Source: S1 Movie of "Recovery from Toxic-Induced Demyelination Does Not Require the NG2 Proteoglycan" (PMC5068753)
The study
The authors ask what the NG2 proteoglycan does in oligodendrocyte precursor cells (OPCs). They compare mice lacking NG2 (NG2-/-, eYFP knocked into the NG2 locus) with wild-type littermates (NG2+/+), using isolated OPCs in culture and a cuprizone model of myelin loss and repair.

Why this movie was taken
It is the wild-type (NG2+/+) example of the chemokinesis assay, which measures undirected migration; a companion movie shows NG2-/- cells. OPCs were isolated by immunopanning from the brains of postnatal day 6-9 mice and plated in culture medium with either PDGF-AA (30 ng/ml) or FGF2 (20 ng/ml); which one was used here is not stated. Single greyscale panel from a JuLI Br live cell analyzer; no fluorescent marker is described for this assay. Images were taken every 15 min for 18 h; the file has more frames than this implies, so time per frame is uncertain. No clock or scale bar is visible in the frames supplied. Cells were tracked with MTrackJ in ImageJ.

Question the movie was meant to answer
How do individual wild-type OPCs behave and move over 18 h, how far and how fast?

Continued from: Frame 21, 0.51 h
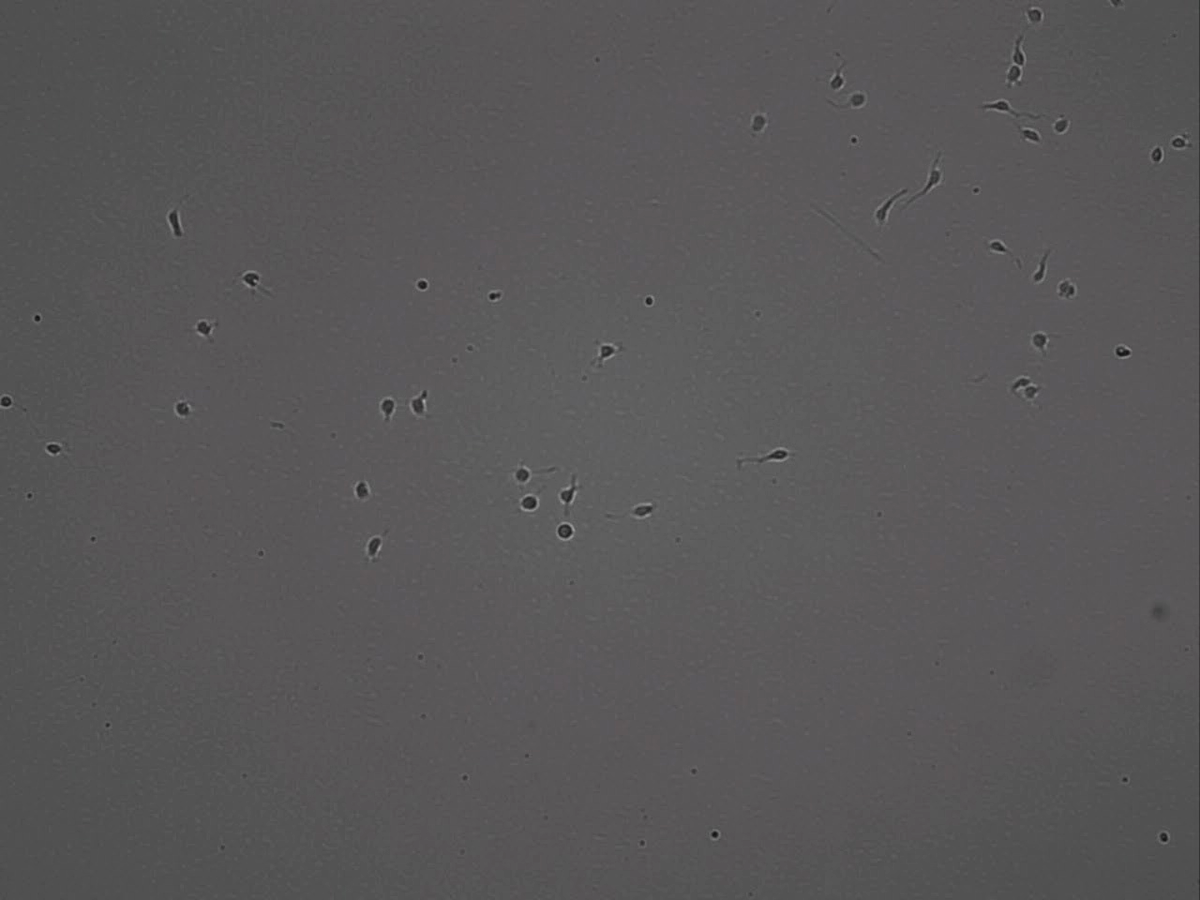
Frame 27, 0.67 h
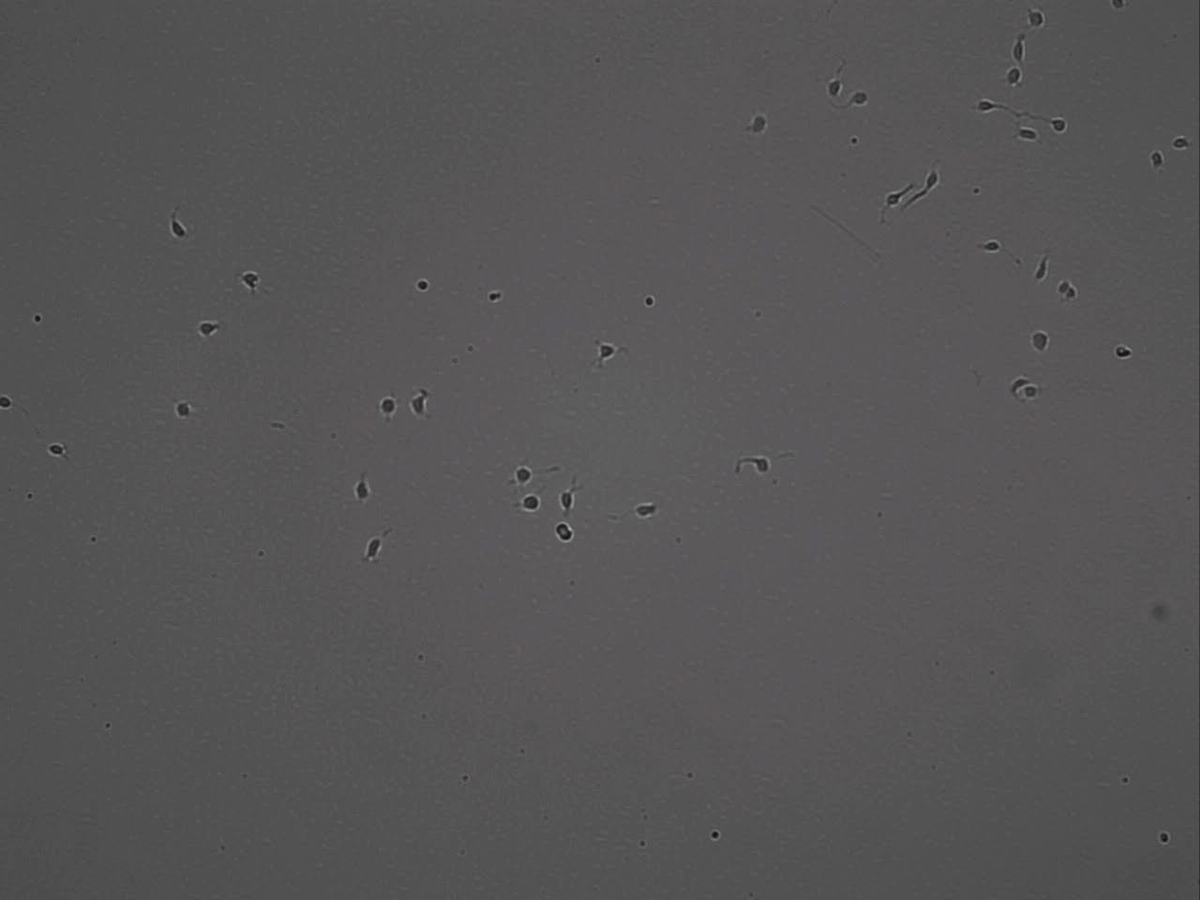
The smooth, round cell in the small central cluster has divided. It stayed round and without processes for most of the interval, then pinched into two bodies of similar size. This settles the earlier doubt in favour of mitotic rounding and is the second division seen, so growth-factor-driven cycling continues alongside migration.

The isolated cell with the anchored process tip has advanced about one soma width toward that tip. Its process shortened from the soma end while a thin tail lengthened behind, making it bipolar. The soma moved in successive steps, as expected if actomyosin contraction and microtubule-guided nuclear movement pull it toward a fixed adhesion; the tail probably persists because rear adhesions release more slowly.

In the crowded group, the elongated cell's soma kept moving away from its trailing process. A rounded neighbour has become tapered, with a thin process that now appears to meet it; real contact or simple overlap cannot be distinguished. Most other somata barely moved.

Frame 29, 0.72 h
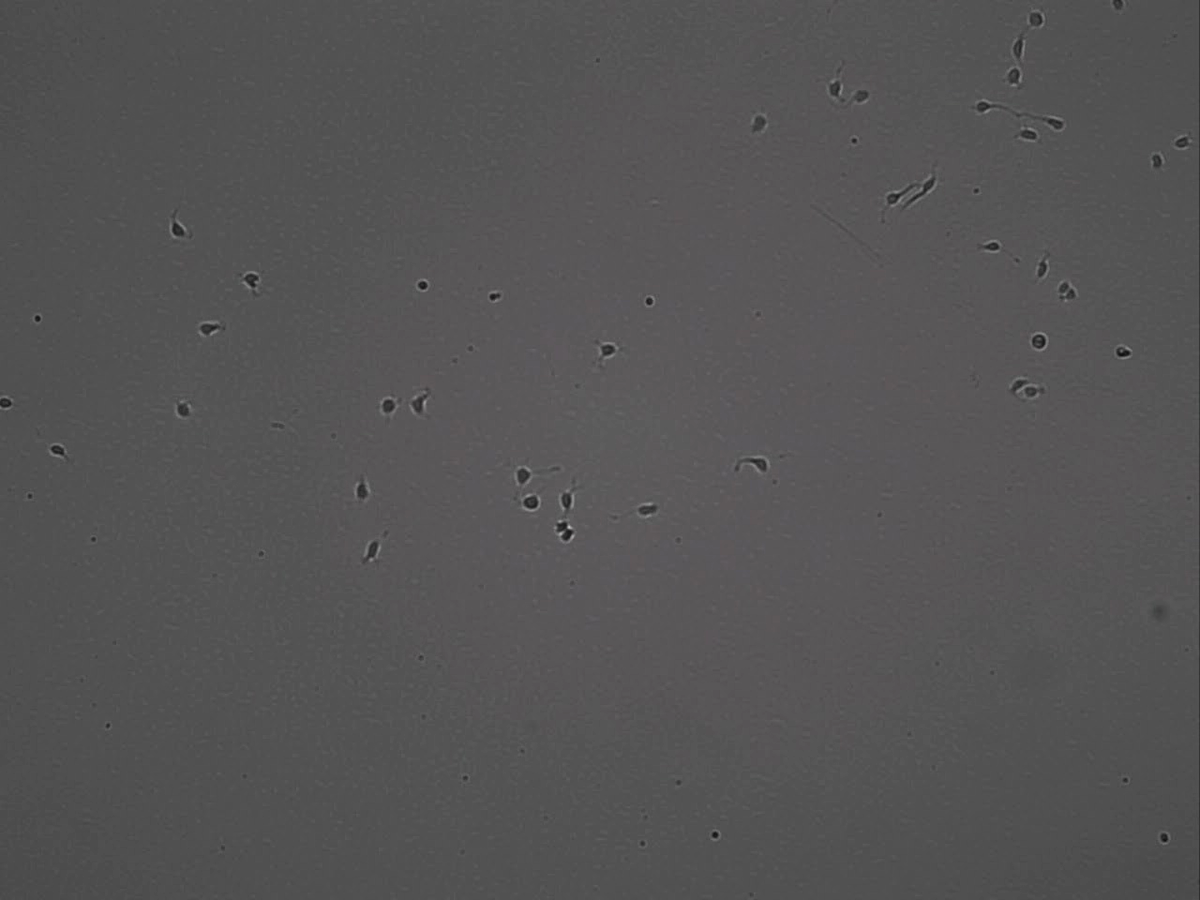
The newest daughters, in the small central cluster, have quickly lost their smooth outlines: the pinched pair became two knobbly bodies still touching, with the furrow between them deeper. Such lobes soon after cleavage fit blebbing, in which pressure pushes membrane out where the cortex is weak, or early respreading. The first division was also followed by ragged outlines, so this may be a regular exit from mitosis here.

Another precursor, above the close pair at the edge of the crowded group, has changed from angular to a smooth, compact sphere with a bright rim. Mitotic rounding is likely, given what the central cell did, but loss of adhesion remains possible until it cleaves or respreads.

Elsewhere, one of two cells joined by processes has stretched its rounded soma into a taper along its process, probably as traction builds before a step. One of the paired elongated cells has edged its soma along its own axis, while most others stayed put.

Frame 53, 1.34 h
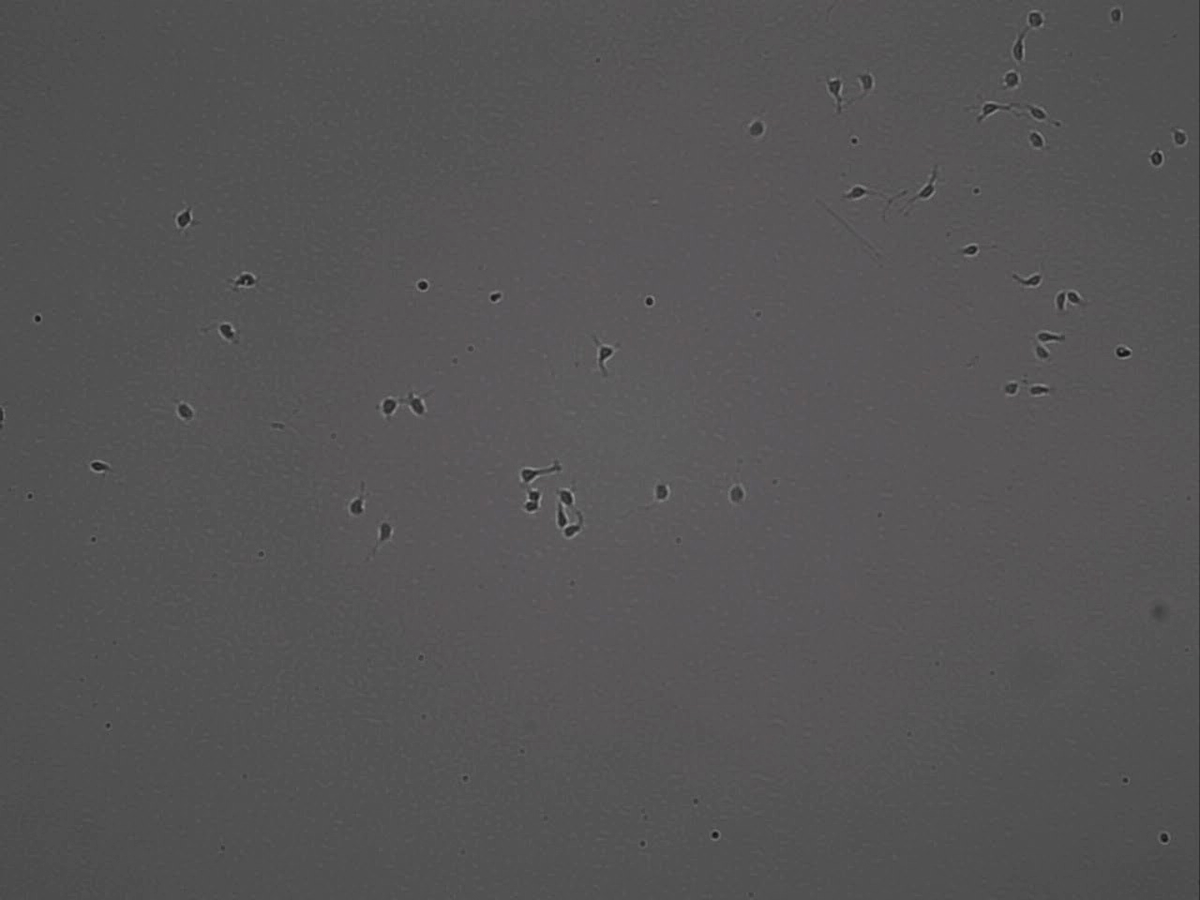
Proliferation and migration are now running side by side. The bright-rimmed sphere at the edge of the crowded group split early in the interval, confirming mitotic rounding. Its daughters have already tapered and begun to grow processes. A second precursor, in the small central cluster, smoothed into a similar sphere and then cleaved, making four divisions so far. The cluster's older daughters have lengthened and shifted apart, and one has a curved process, so their lobed stage led to respreading rather than death. Adhesion and actin-driven protrusion probably return as mitotic tension falls.

The clearest traveller is the lone cell at the far left: it extended a long process first, then its soma advanced more than its own length along that side, mostly late on. This supports extension followed by traction. The hooked bipolar cell completed the same kind of step: its soma was drawn through the thick process to the anchored end, then drifted a little beyond it and rounded up with only a faint thread left. Having used up its leading process, it may now repolarise, or prepare to divide. One of the paired elongated cells also moved off, trailing a process toward its partner.

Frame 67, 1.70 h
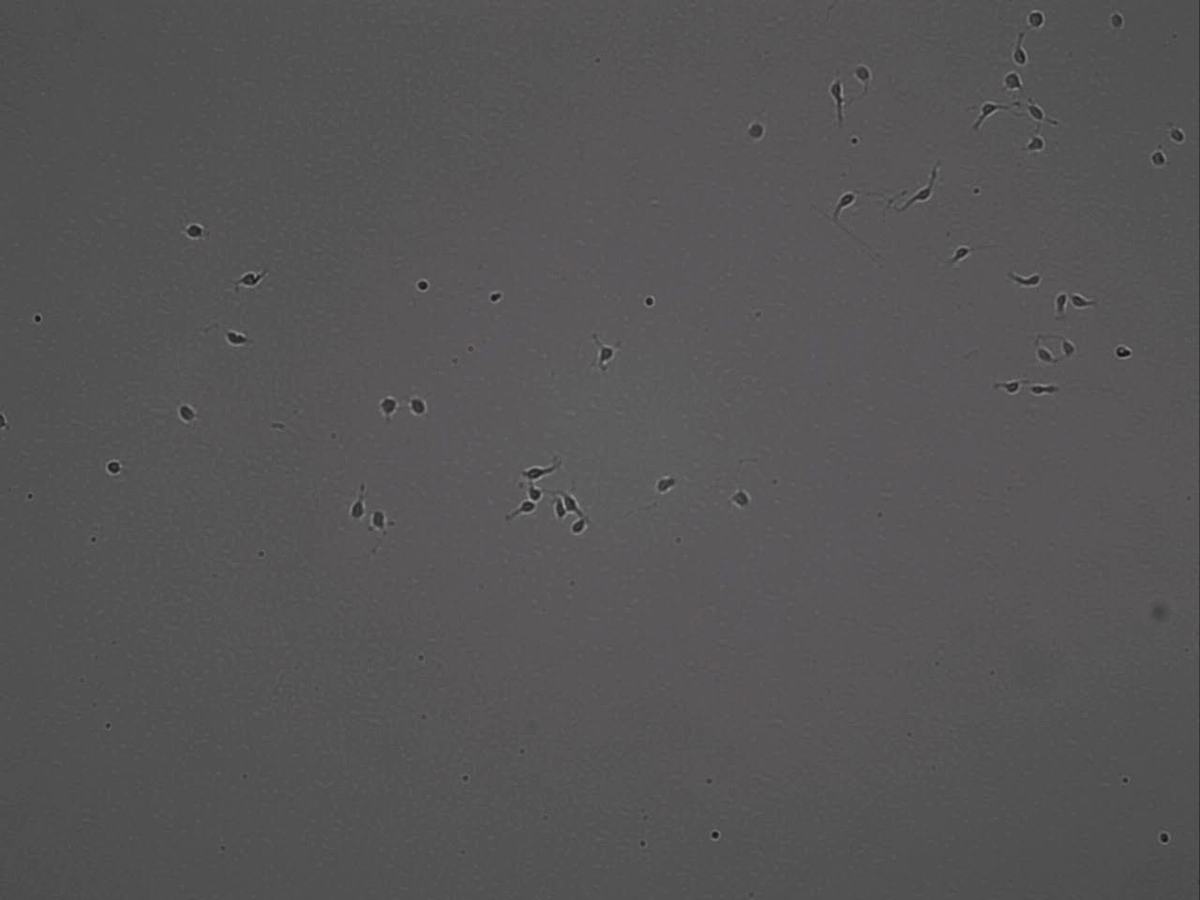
The newest daughters in the small central cluster have left mitosis and are polarising. First they loosened their contact, then the lower one grew a process pointing away from its sister, while the upper stayed beside its older neighbour. Near the right edge, the sphere's daughters have also separated and are now joined mainly by thin, curved processes. Division is therefore feeding migration: daughters probably rebuild adhesions and actin protrusions, then pull apart.

Several somata are moving away from their long, thin processes, including the lower of the two neighbours left of the cluster, which stepped toward its partner and left its tail behind. In the crowded group, one cell has swung its soma away from its old process and grown a new one opposite, toward the thin line on the substrate. This looks like repolarisation, with that line possibly guiding it.

The lone far-left traveller advanced another soma width, then became smooth and rounded. Another cell just lost its projections without moving. Either could be preparing to divide or have lost adhesion; neither has cleaved.

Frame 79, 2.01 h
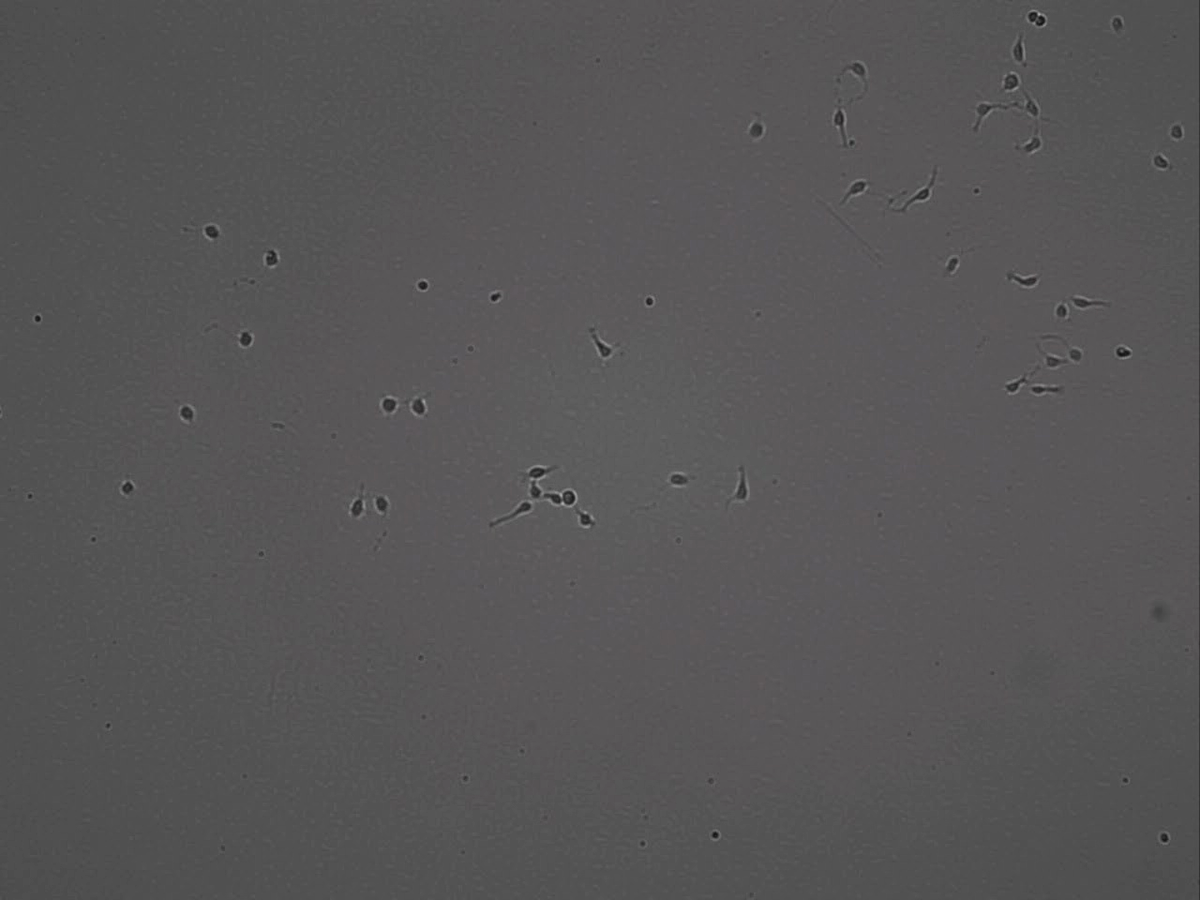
Proliferation continues in step with travel. A rounded cell at the top of the crowded group has cleaved into two touching spheres, the fifth division seen. In the central cluster, an elongated cell shortened and then became a smooth, bright-rimmed sphere; mitotic rounding is likely, but it has not cleaved. Its neighbour has built a longer process pointing out of the cluster.

The isolated cell to the right of the cluster shows polarisation in stages: a thin process became clear, thickened, and then its soma tapered and shifted into it. Cytoskeleton probably fills the successful protrusion before contraction pulls the nucleus forward. In the upper pair, one soma moved along its leading process, leaving a curved thread toward its partner. Several left-hand cells instead moved away from thin tails, probably because rear adhesions release slowly.

The cell beside the substrate line has drawn back from it, so guidance by that line now looks doubtful. The rounded far-left traveller moved without dividing, so its rounding need not mean mitosis.

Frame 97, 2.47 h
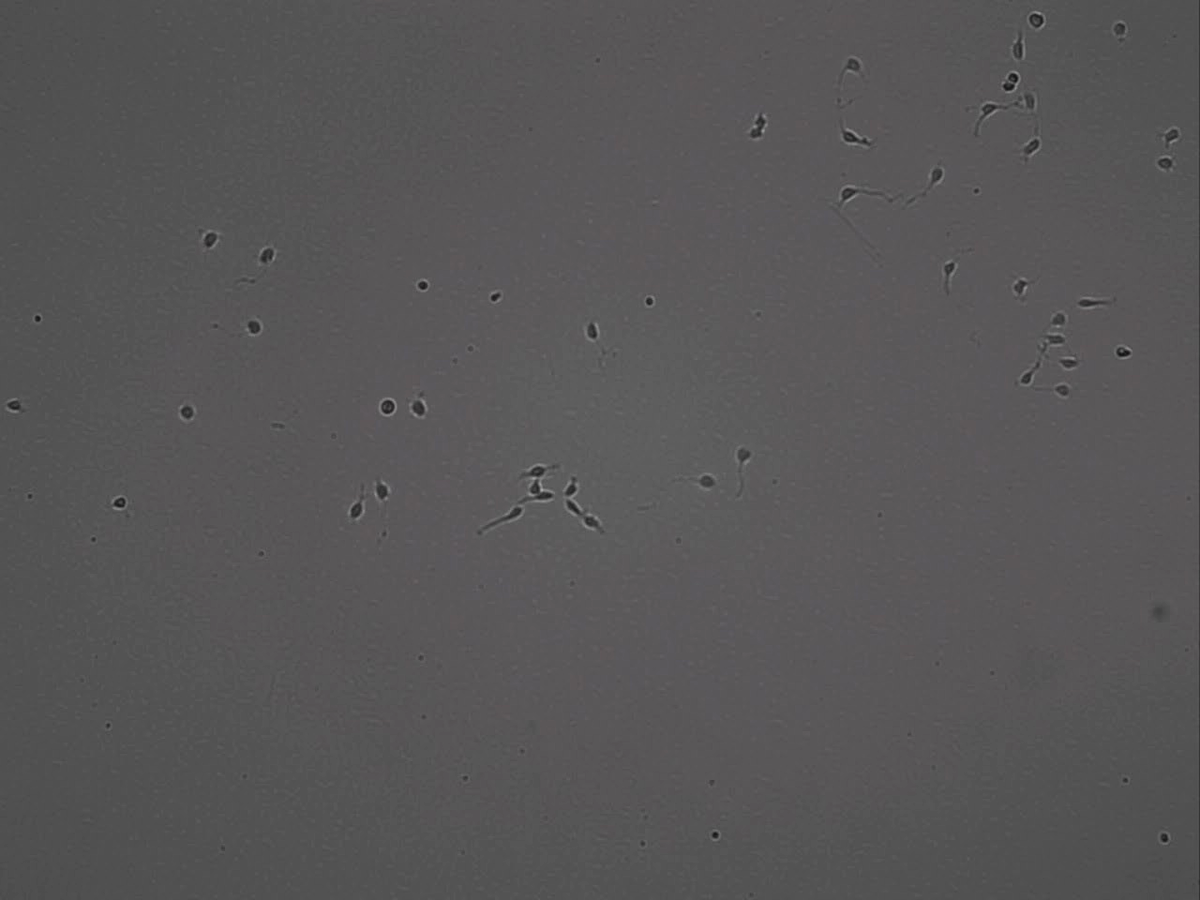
Division and travel are both brisk. The central cluster's bright-rimmed sphere cleaved early, confirming mitotic rounding, and within a frame or two its daughters had elongated apart, the lower one abutting an older neighbour. Two more spheres cleaved late: the isolated cell above centre, now a knobbly pair, and one within the crowded group. Another cell, in the left-hand pair, has become smooth and rounded, perhaps to follow.

The tapered cell right of the central cluster shows translocation most clearly. Its soma slid through its thick process to the far end, leaving a thin tail where the body had been; rear actomyosin contraction probably drives the nucleus into an adhered leading process. Its neighbour advanced toward it, also trailing a thread, and the isolated cell above the cluster did likewise. These different headings fit undirected migration.

The touching spheres at the top edge now show a single round outline. One daughter may lie over its sister while adhesion is still weak, or the furrow may have relaxed, so whether that cleavage finished is unsettled here.

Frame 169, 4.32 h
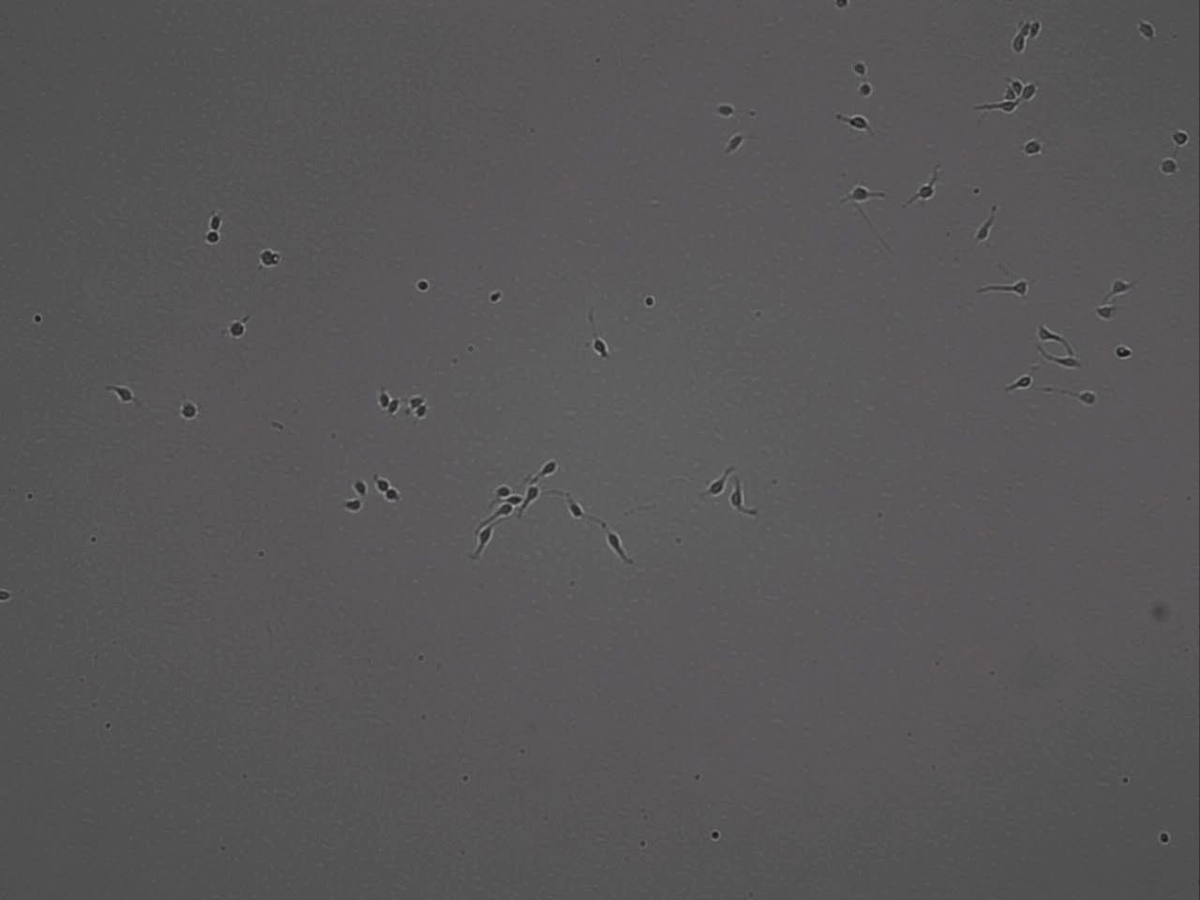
Growth-factor-driven proliferation now dominates the left side. Both members of the pair left of the central cluster cleaved, one after the other, and so did both cells of the pair below them. Another at upper left and one of the upper process-linked cells split late. With a sphere in the central cluster that cleaved between two neighbours, this makes seven clear divisions. The top-edge body has also resolved into two separate cells, so that earlier cleavage did end in daughters. In other OPC cultures, sister cells have correlated cycle times (PMC1481529), so neighbours dividing close together may be sisters. The isolated knobbly pair's daughters first arched apart, then separated and polarised.

Travel continues without a shared heading: one far-left cell moved several soma lengths inward while another drifted to the edge. The isolated cell above the cluster never released its lower tail: the tip stayed anchored, the tail thickened, and late on the soma slid back down it, leaving a new tail above. An old trailing process can thus become the leading one, probably when its adhesions outlast those at the front.

The "substrate line" is no fixed mark: its far end stayed put while its near end swung with the adjacent soma, so it is probably an anchored thin process, or a loose fibre the cell pulls.

